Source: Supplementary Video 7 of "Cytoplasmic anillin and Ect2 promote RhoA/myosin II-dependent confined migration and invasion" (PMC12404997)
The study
The authors ask how cancer cells move through tight spaces, and what anillin and Ect2, two proteins best known from cell division and mostly nuclear between divisions, do in it. They use microchannels, gels, mice and chick embryos.

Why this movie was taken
It is part of the live-animal work. Human HT-1080 fibrosarcoma cells expressing GFP-anillin and NLS-mCherry were implanted in the deep dermis of a nude mouse and filmed by multiphoton microscopy through a skin-fold window. The view is near the tumour edge and includes a confined cell. Top: GFP-anillin (GFP-ANLN), dark purple (low) to pale yellow (high). Bottom, same field: NLS-mCherry, a nuclear-targeted marker used to judge whether the nuclear envelope is intact, blue (low) through green and red to grey (high). Purple arrowheads are the authors' pointers. Frames are probably maximum projections of stacks with 5 µm steps; the stated interval is 20 min. The clock, apparently hours:minutes, runs from 00:00 to 04:20. Scale bar 20 µm.

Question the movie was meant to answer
Where are anillin and the nuclear marker in a confined tumour cell in living tissue, does either distribution change over time, and are any changes related?

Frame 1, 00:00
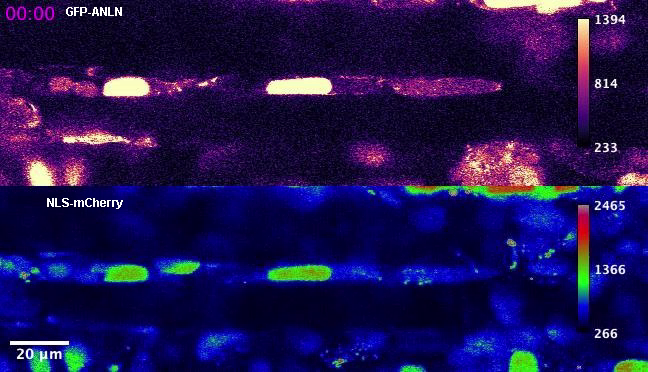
These HT-1080 cells are invading mouse dermis at the tumour margin, where they squeeze along whatever gaps the tissue leaves. Anillin is a scaffold that binds actin, myosin II, septins and RhoA. Between divisions, nuclear import normally keeps most of it in the nucleus, and entry into mitosis frees it to organise the contractile cortex. Ect2, which activates RhoA, is handled similarly but is not labelled here. The test is whether squeezing lets anillin out without division: if the envelope opens, NLS-mCherry should spill into the cytoplasm too, then be re-imported after repair.

Several cells lie end to end in a narrow track, probably a cleft between unlabelled tissue fibres. Two have blunt, elongated nuclei only about 6 µm wide, rich in both anillin and NLS-mCherry, so their envelopes appear to be holding. Their anillin signal saturates the display, so small losses would be hidden. Between them, a slimmer nucleus retains NLS-mCherry but shows little anillin, while thin anillin-rich streaks lie nearby, possibly at that cell's cortex. Below the track, a spindle-shaped cell has strong anillin but no distinct mCherry nucleus, which could mean leakage, mitosis or simply low marker expression. One frame cannot say whether any of these states is changing.

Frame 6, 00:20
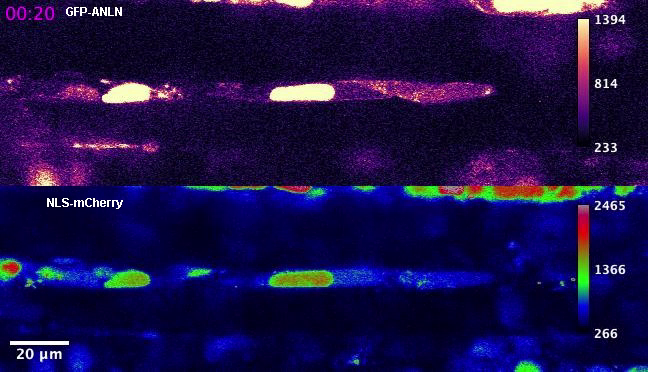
The two anillin-rich nuclei still hold both proteins, so this interval gives no new sign of envelope opening. NLS-mCherry stays concentrated in each and does not flood the cytoplasm. A faint haze does lie just ahead of the front nucleus, though, and little lies behind it, so that cell's cytoplasm may already hold some marker. The rear nucleus has changed from a blunt block to a tilted, tapering shape, suggesting that its load or orientation shifted, while the front one barely changed.

Ahead of the front nucleus, a long cell process remains low in NLS-mCherry, and anillin now outlines its edges more clearly. The narrow stretch nearest the nucleus has filled out and the tip has drawn back about 2 µm. That fits an actively remodelling cortex, though whether the process belongs to this cell is uncertain.

The slim nucleus now appears shorter, and anillin clumps lie between it and the rear nucleus, so the earlier streaks may belong to the rear cell instead. Neighbouring cells dim together in both channels, most likely through a focal shift, so their fading is not evidence of protein loss.

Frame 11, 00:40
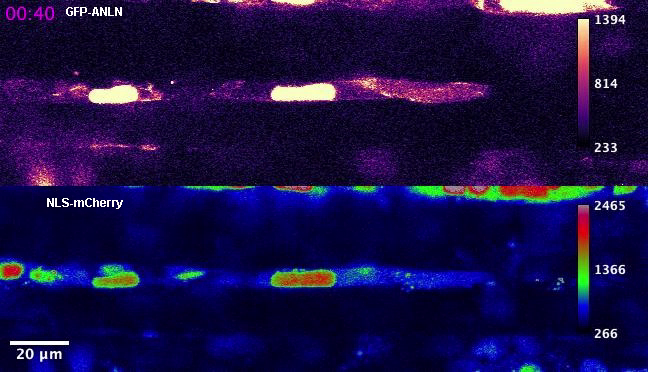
The cell with the rear anillin-rich nucleus is moving along the track while the front one stays nearly still. The rear nucleus has slid about 4 µm away from its neighbour and gone from tapered back to blunt, so the earlier tilt was reversible deformation. The front nucleus held its place, so this is not tissue drift. "Rear" and "front" therefore describe position only, not a shared direction of travel. The anillin clumps travelled with the rear nucleus, which strengthens the case that they belong to that cell, probably at its cortex. The nucleus has also come alongside a small NLS-mCherry body.

Both nuclei keep NLS-mCherry. It even reads higher in the front one, perhaps through focus, so nothing points to rupture. In the process beside the front nucleus, both markers rise in a local patch; that looks more like cell material thickening or entering focus than a leak, which should spread and deplete the nucleus. The process tip has withdrawn slightly again and lost its anillin spot.

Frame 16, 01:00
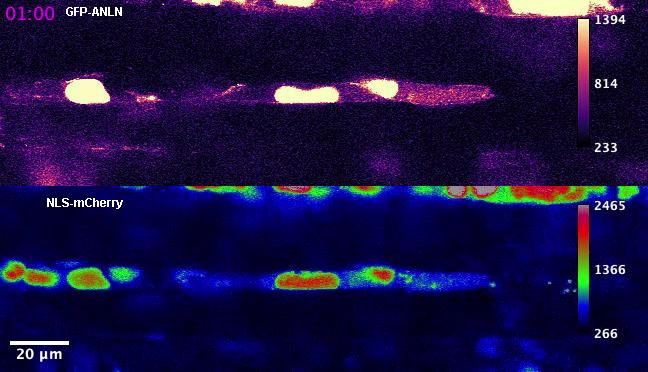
A compact body rich in both anillin and NLS-mCherry, about 10 µm long, has appeared in the process beside the front nucleus, exactly where both markers first rose at 00:40. It is most likely a nucleus, so this process is probably a separate confined cell, and the earlier patch was its first sign. Joint accumulation could mean that the nucleus is re-importing both proteins after leakage, but it could also have moved into the imaged depth. Anillin still fills the rest of the cell while NLS-mCherry stays low there, so any return of anillin is incomplete.

The front nucleus holds both markers, arguing against it having shed this body. The rear nucleus has moved about 9 µm farther away and broadened from roughly 6 to 9 µm without losing NLS-mCherry, as if it had entered a wider space. An anillin patch stays behind, perhaps at that cell's trailing cortex, so the clumps do not simply travel with the nucleus. The slim nucleus has faded, through leakage or focus.

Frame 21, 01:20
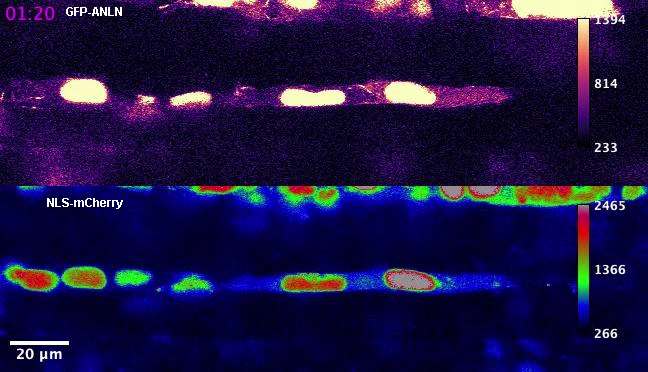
The leading cell now has a full-sized nucleus, confirming that the compact body seen at 01:00 was part of one. It has grown from about 10 to 17 µm long and moved several micrometres towards the tip, which has advanced about 6 µm, reversing its earlier withdrawal. NLS-mCherry in it has climbed to near the top of the scale, but the process ahead held little of this marker beforehand and has lost none. The NLS-mCherry seen in this part of the track has roughly doubled in 20 min, so redistribution within the visible cell cannot supply the rise. The nucleus has most likely squeezed or tilted into the imaged depth; re-import after an envelope leak is now the weaker reading. Anillin in the process ahead is nearly unchanged. Anillin strands behind the nucleus probably mark rear cortex.

Where the slim nucleus had faded, a nucleus now holds abundant anillin with moderate NLS-mCherry. Re-import is possible if it is the same nucleus, but a different one may have entered the imaged depth. The front nucleus, still slightly waisted, and the rear nucleus retain both markers.

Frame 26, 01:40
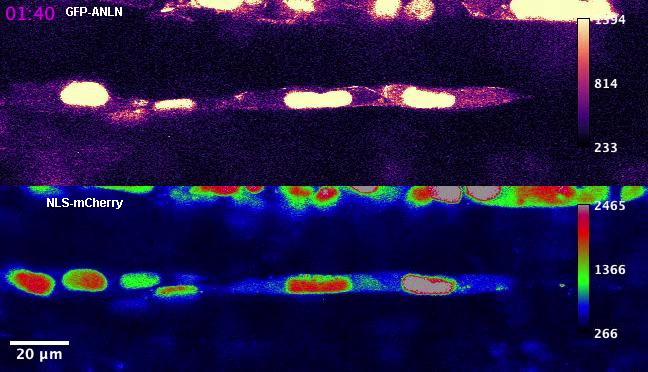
The leading cell is advancing along the track with its nuclear envelope apparently intact. Its nucleus moves about 6 µm forward and its tip a few micrometres, so nucleus and front now travel together, the nucleus at roughly 18 µm/h. NLS-mCherry remains near the top of its scale in this nucleus and low in the process ahead. Anillin strands and mesh are now clearer just behind the nucleus, probably rear cortex. Actomyosin contraction there could help push the nucleus forward, but force is not shown. Anillin also persists in the cytoplasm ahead.

The front nucleus advances about 2 µm and stretches by about 1 µm, keeping its waist. Its NLS-mCherry is not reduced, but the haze behind it has strengthened and thin anillin lines now trace the cell edge ahead. This could be an early small leak or cytoplasm coming into focus. The rear nucleus barely moves.

The slim, anillin-rich nucleus slides about 5 µm the opposite way, thins and tucks beside the small NLS-mCherry body. Its mCherry looks brighter and sharper, which could reflect compaction, import or better focus; nothing suggests leakage.

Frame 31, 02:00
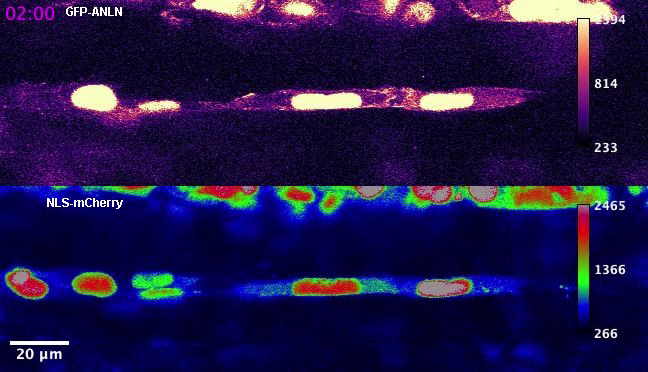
The leading cell keeps migrating steadily with its nucleus intact, while the cells behind it shuffle in both directions. Its nucleus and tip each advance about 5-6 µm, as in the previous interval, and NLS-mCherry stays near the top of its scale with only a faint signal in the process ahead. Anillin still fills that process and has broken into a looser mesh and spots behind the nucleus, so the presumed rear cortex is being remodelled. Anillin outside a sealed nucleus may be left over from an earlier leak or simply a cytoplasmic pool.

The front nucleus follows by 2-3 µm and lengthens slightly. NLS-mCherry haze behind it is a little stronger, but the nucleus is not depleted, so leakage is not established.

The rear nucleus reverses, moving about 3 µm towards the front. The slim nucleus slides about 5 µm backwards, alongside the anillin-poor mCherry body moving the other way, so these are probably separate cells passing each other. The slim nucleus loses some NLS-mCherry but keeps abundant anillin; a focal shift or slight leak could explain this.

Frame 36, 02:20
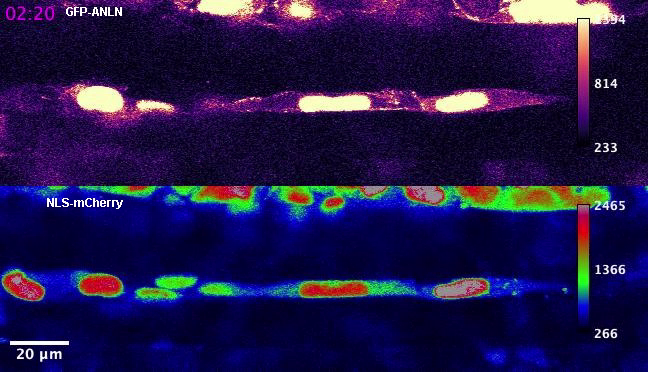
The leading cell keeps migrating with an apparently intact envelope, now stretching as it goes: its nucleus advances about 5 µm and tilts, while the tip gains roughly 7 µm. NLS-mCherry stays high in this nucleus and low ahead of it, where anillin persists.

The front nucleus follows by 2-3 µm and straightens. NLS-mCherry haze in the cytoplasm ahead of it now extends almost to the leading nucleus and is also somewhat stronger, without nuclear depletion. Forward spread of that cell explains the wider reach, but not the higher level, so a small leak is possible. The anillin mesh overlaps this haze, so part of what I called the leading cell's rear cortex may belong to the follower. An oblique anillin strand against the back of the leading nucleus remains the better rear-cortex candidate.

The rear nucleus moves forward about 2 µm, and anillin appears at its trailing side, consistent with cortical recruitment there. The anillin-poor mCherry body passes the slim nucleus, advancing about 8 µm. A second such body appears ahead of it, probably a nucleus entering the imaged depth.

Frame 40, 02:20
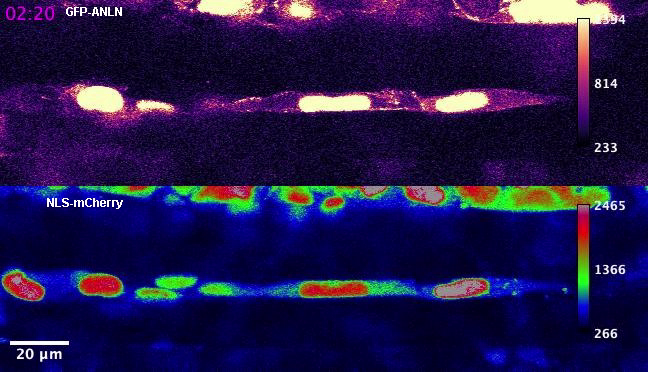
No biological time passes here: the clock stays at 02:20 and the cells, anillin and NLS-mCherry are unchanged, so this is the same time point held and not evidence that the envelopes stayed stable.

The held view does sharpen one question. The follower's cytoplasmic NLS-mCherry ends abruptly just behind the leading nucleus, close to the oblique anillin strand, which supports a boundary between two cells and places the haze in the follower. That cytoplasm carries about half as much NLS-mCherry again as the leading cell's process, although its nucleus is the dimmer of the two, so the follower holds its marker much less tightly. A small or slow leak is possible, as is a high cytoplasmic pool from weak import. A falling nuclear signal as the cytoplasm brightens would favour a leak; the reverse would favour re-import.

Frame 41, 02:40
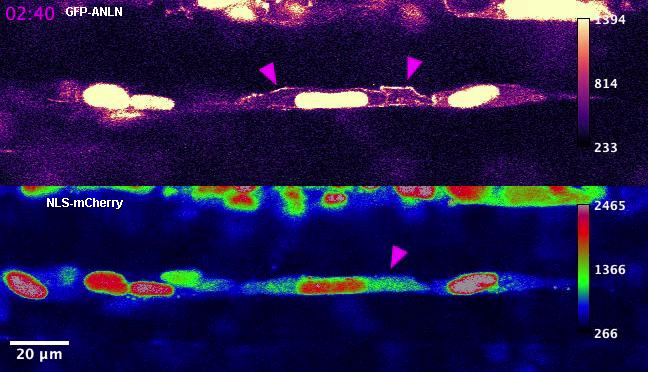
The follower's anillin reorganises sharply: it gathers into nearly continuous lines along the cell edge ahead of and behind the nucleus, the change being strongest along one side. This is the clearest cortical recruitment so far, and it comes after a gradual filling of the cytoplasm with NLS-mCherry, not with a sudden burst of it. NLS-mCherry rises a little behind the nucleus, stays level ahead of it, and drops only a few percent inside, while neighbouring tumour cells dim slightly too. A small leak remains plausible, but this interval alone does not show one opening. The nucleus stays put or slips back about 1 µm.

Leaked anillin could be binding cortical actomyosin, but the saturated nuclear signal hides whether the nucleus supplied it, and a cytoplasmic pool could serve as well. The oblique strand now joins the follower's outline, so I probably misassigned it to the leader's rear.

The leading nucleus advances about 4 µm, keeping NLS-mCherry high, and its cell sends a thin process about 12 µm beyond its former tip. The slim nucleus presses against the rear one and regains NLS-mCherry, through import or focus.

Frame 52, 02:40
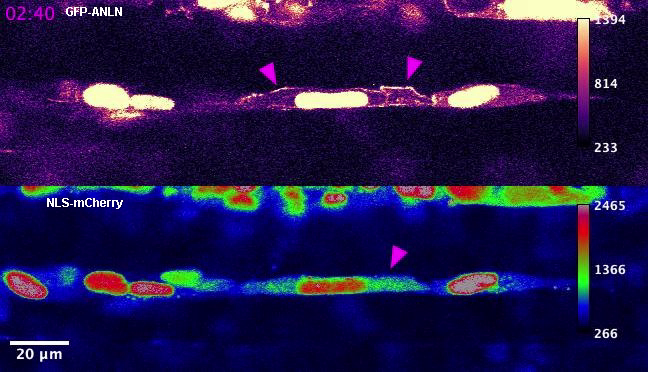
No biological time passes here: the clock stays at 02:40 and every cell keeps its shape and markers, so this is the same time point held. It cannot show whether the follower's envelope is open or already repaired.

The held view does show the two proteins behaving differently in the follower's cytoplasm. NLS-mCherry fills it diffusely on both sides of the nucleus, as expected of a soluble marker with nothing to bind there, whereas anillin concentrates in thin lines at the cell edge with a weaker signal between them. Spillover alone would give two similar hazes, so cortical binding, probably to actomyosin, active RhoA or membrane lipids, is the best explanation for anillin held at the edge. The leading and slim nuclei remain near the top of the NLS-mCherry scale. They are close to saturation, though, so they cannot rule out a slight general dimming behind the few-percent dip in the follower's nucleus.

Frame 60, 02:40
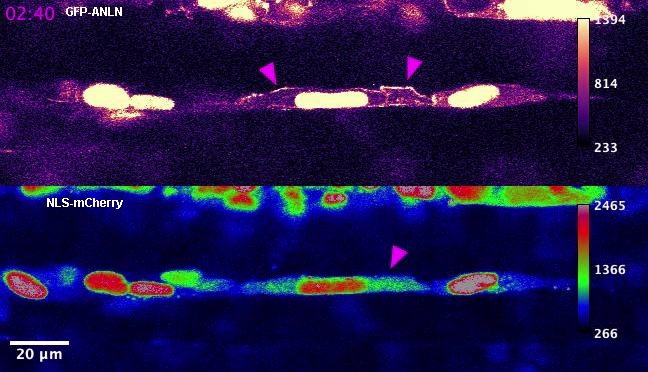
The cells remain at the same held time point, 02:40. Every nucleus, anillin line and NLS-mCherry haze is unchanged, so nothing here shows whether the follower's envelope is leaking, sealed or catching up by import.

The held view does argue against cell division as the source of the follower's cortical anillin. Its nucleus is still a smooth, elongated body rich in both proteins. In mitosis, the envelope would disassemble and NLS-mCherry would spread through a cell that usually rounds up. The cortical anillin therefore belongs to an apparently interphase cell that is still stretched along its track. The leading cell shows that the two markers need not go together: anillin fills its cytoplasm while NLS-mCherry there stays low. Some anillin may thus lie outside the nucleus without a current leak, and the follower's cortical lines could draw partly on such a pool.

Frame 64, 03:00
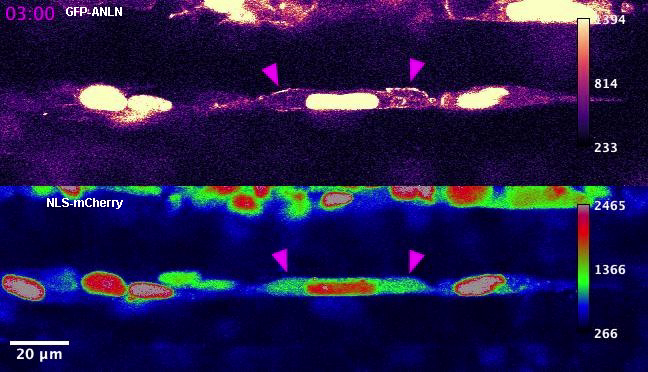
The follower is now pulling up its rear while its NLS-mCherry stays poorly partitioned. The trailing limit of its cytoplasmic NLS-mCherry moves forward about 7-8 µm and its nucleus 4 µm, but its front edge hardly moves, so the cell shortens around its nucleus. NLS-mCherry is slightly brighter behind the nucleus, while the nuclear signal shows no clear recovery. Net re-import is therefore not evident, though withdrawal of a thin tail into a thicker body could brighten the rear without new leakage.

Anillin still lines the cortex at both ends, most strongly at the front, with curled structures inside the front cytoplasm. Anillin-rich threads remain behind, probably a retraction tail. Cortical anillin could be supporting actomyosin contraction that draws the rear in, but force is not measured.

The leading nucleus advances about 3 µm with NLS-mCherry still high. A short anillin band just behind it, now separate from the follower's outline, is a better candidate for the leader's rear cortex.

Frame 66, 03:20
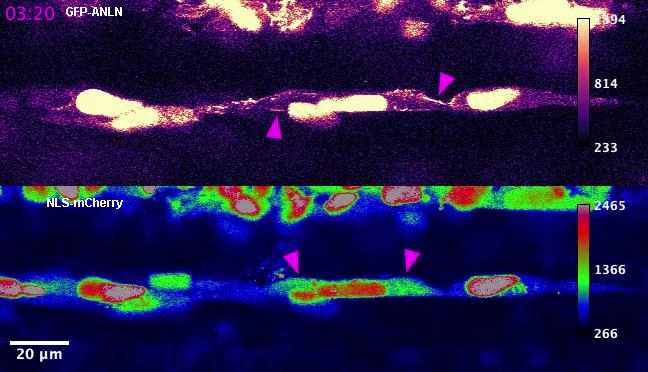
The follower stays poorly partitioned without getting clearly worse: NLS-mCherry remains diffuse on both sides of its nucleus, with neither nuclear recovery nor further nuclear loss. The main nuclear body keeps its length of about 24 µm and advances roughly 3 µm, but a lobe rich in both markers now adjoins its rear. A nuclear bulge or herniation is possible. Because the main body has not shortened and a blurred anillin signal lay beneath it earlier, another cell's nucleus rising into the imaged depth seems likelier.

Anillin remains at the follower's edge but has reorganised: the arched front outline has become a thin line tapering towards the leader, and the curled structures are less distinct. The front may be narrowing as it extends. The leader's separate rear band is no longer clear, so that assignment is weaker.

The leader advances about 4 µm with NLS-mCherry high. The slim nucleus slides backwards and overlaps the rear nucleus, without evident mCherry loss. Beneath the pair, where blurred anillin has lain for some time, a third nucleus comes into view, rich in anillin with only moderate NLS-mCherry.

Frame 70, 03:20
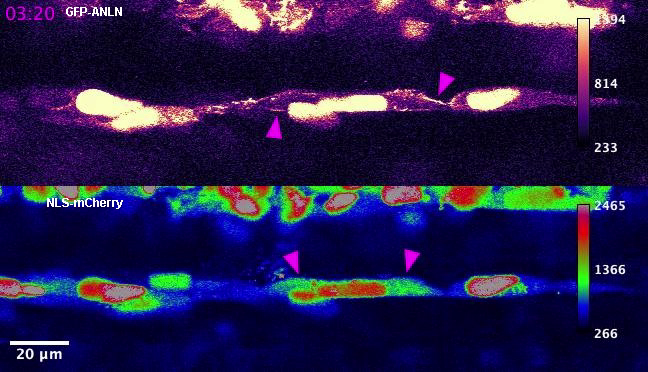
No biological time passes here: the clock stays at 03:20 and the cells and both markers are unchanged, so this is the same time point held. It cannot show whether the follower's envelope is still open.

The held view does give a rough sense of how far the follower's compartments have mixed. Its nucleus reads less than about twice its cytoplasm for NLS-mCherry, whereas the leader's nucleus exceeds its cytoplasm several-fold. The follower therefore keeps only a shallow gradient, as expected if import is competing with a leak or has not yet caught up after one. Its anillin instead stays in thin lines at the cell edge.

The rear lobe has its own NLS-mCherry rim, drops below the follower's straight lower edge and is roughly 10 µm long. Nuclear blebs seen in other confined cells are usually smaller, so a neighbour's nucleus remains the better explanation.

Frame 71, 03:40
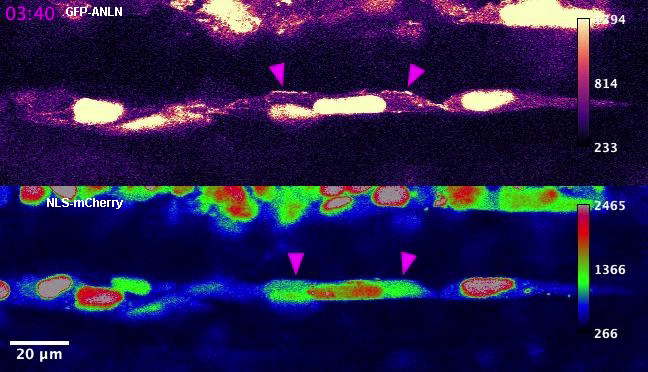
The follower now shows the pattern expected of an envelope leak: its nucleus holds position and length but loses about a tenth of its NLS-mCherry, while the cytoplasm ahead brightens slightly. This is the first clear opposing change in the two compartments, and it favours net loss over re-import, though focus could contribute. Anillin arches along the cell edge at both ends again, so the cortex keeps remodelling while the nucleus is stalled.

The rear lobe slides 6-7 µm backwards while the main nucleus stays put. This independent movement strengthens the case for a neighbour's nucleus. It dims in anillin and blends into the NLS-mCherry haze, through leakage or a depth change, so some haze behind the follower may belong to this neighbour.

The leader's nucleus retreats about 2 µm, its first clear pause in advance since 01:20, with NLS-mCherry still high. The slim nucleus now lies over the rear one, the two forming a single block that stays rich in both markers. The third nucleus beneath separates from them, thin and anillin-rich but low in NLS-mCherry, with anillin strands reaching ahead of it.

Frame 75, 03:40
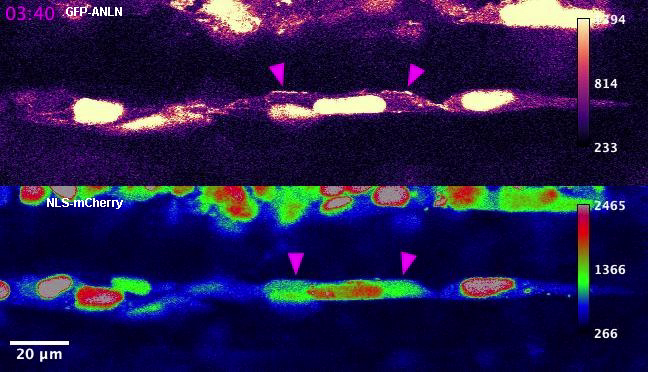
No biological time passes here: the clock stays at 03:40 and the cells, anillin and NLS-mCherry are unchanged, so this is the same time point held. It cannot show whether the follower's envelope has resealed.

The held view does show how tightly the follower is confined. Its nucleus, about 6 µm wide, spans almost the whole width of the cell, leaving little cytoplasm beside it, while NLS-mCherry fills the cytoplasm at both ends. That squeeze is a plausible cause of the leak, although the rupture site is not resolved. Anillin's edge lines are clearest over these two cytoplasmic ends; alongside the nucleus, saturated nuclear anillin could mask any cortical signal.

In the leader's process, a hollow-looking body about 2 µm across lies just ahead of the nucleus in the NLS-mCherry channel, with no clear anillin counterpart. Similar small spots have dotted this process since the start, so a vesicle or lysosome holding mCherry, or an autofluorescent granule, is likelier than a micronucleus or shed nuclear fragment.

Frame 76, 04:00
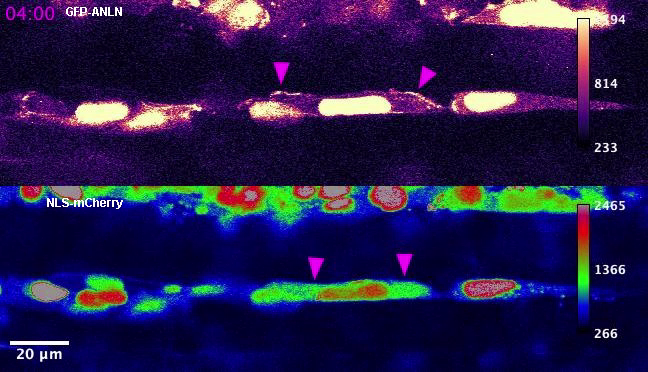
The follower still has a poorly partitioned nucleus, but it now advances about 2 µm. NLS-mCherry remains diffuse in its cytoplasm at both ends, and the nucleus is uneven, slightly brighter in front and lower behind, so neither further net loss nor re-import is clear.

The rear lobe slides another 6-7 µm backwards and separates from the follower's nucleus, which all but settles that it is a neighbour's nucleus rather than a herniation. NLS-mCherry persists in the opened gap while anillin there stays low except along the edge. At least part of the rear haze is therefore the follower's own cytoplasm, and its cortical anillin persists at both ends.

The leader resumes a slow advance of about 1 µm with NLS-mCherry high, as anillin sharpens into an arc cupping the back of its nucleus, strengthening the rear-cortex assignment.

The third nucleus, beneath the overlapping rear and slim pair, shortens and thickens while the anillin strands ahead of it draw in to a bright clump, suggesting retraction. The pair now shows two lobes and dims modestly in NLS-mCherry, as expected if the two nuclei overlap less; leakage need not be involved.

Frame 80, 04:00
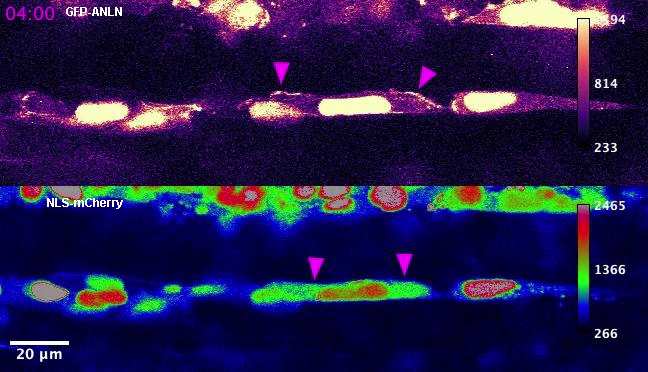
No biological time passes here: the clock stays at 04:00 and the cells, anillin and NLS-mCherry are unchanged, so this is the same time point held and says nothing new about resealing.

The held view helps interpret the follower's uneven nucleus, where NLS-mCherry is higher in the front half. A small soluble protein should cross a 24 µm nucleus within about a minute, so a leak at one end would probably not sustain such a difference. Tilt, thickness or chromatin density is likelier. Loss is better judged from the whole nucleus against its cytoplasm, and that ratio is lower than before 03:40.

The follower's front also gives cleaner evidence than its rear. There, edge-bound anillin and diffuse NLS-mCherry occur together with no other nucleus overlapping. Behind, the anillin line passes over the neighbour's nucleus and could partly belong to that cell.

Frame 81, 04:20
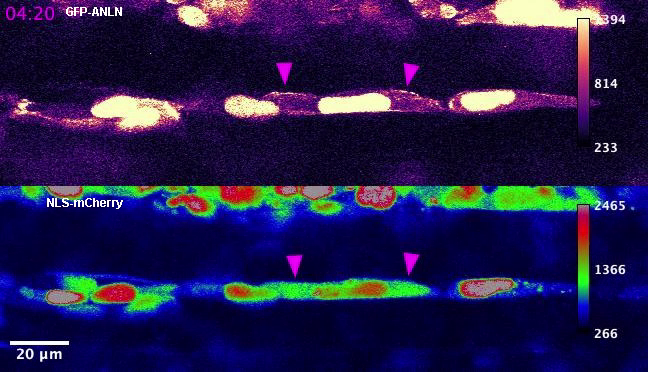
The follower ends the movie still poorly partitioned. Its nucleus stays put with unchanged length and dims further in NLS-mCherry, but only in its rear half, while its cytoplasm remains diffusely filled at both ends. A loss confined to one half fits tilt or focus better than leakage of a mobile protein, so this last step is weak evidence; nothing suggests re-import. The contrast between nucleus and cytoplasm has run down gradually since about 01:40, first as the cytoplasm filled and then, from 03:40, as the nucleus dimmed.

The neighbour's nucleus slides about 8 µm farther back and brightens in both markers, through refocusing or import. Its withdrawal exposes more of the follower's rear cytoplasm, where anillin lines both edges around a dim interior containing diffuse NLS-mCherry. My 04:00 doubt about the rear anillin line therefore weakens: cortical anillin accompanies the displaced marker at both ends. That fits nuclear release followed by cortical binding, but saturated nuclear anillin hides its source.

The leader's nucleus slips back about 1 µm, NLS-mCherry high, while its visible process shortens by about 10 µm, probably retracting. The bright nucleus of the rear pair, its two lobes now merged, advances about 5 µm over the third, anillin-rich one.

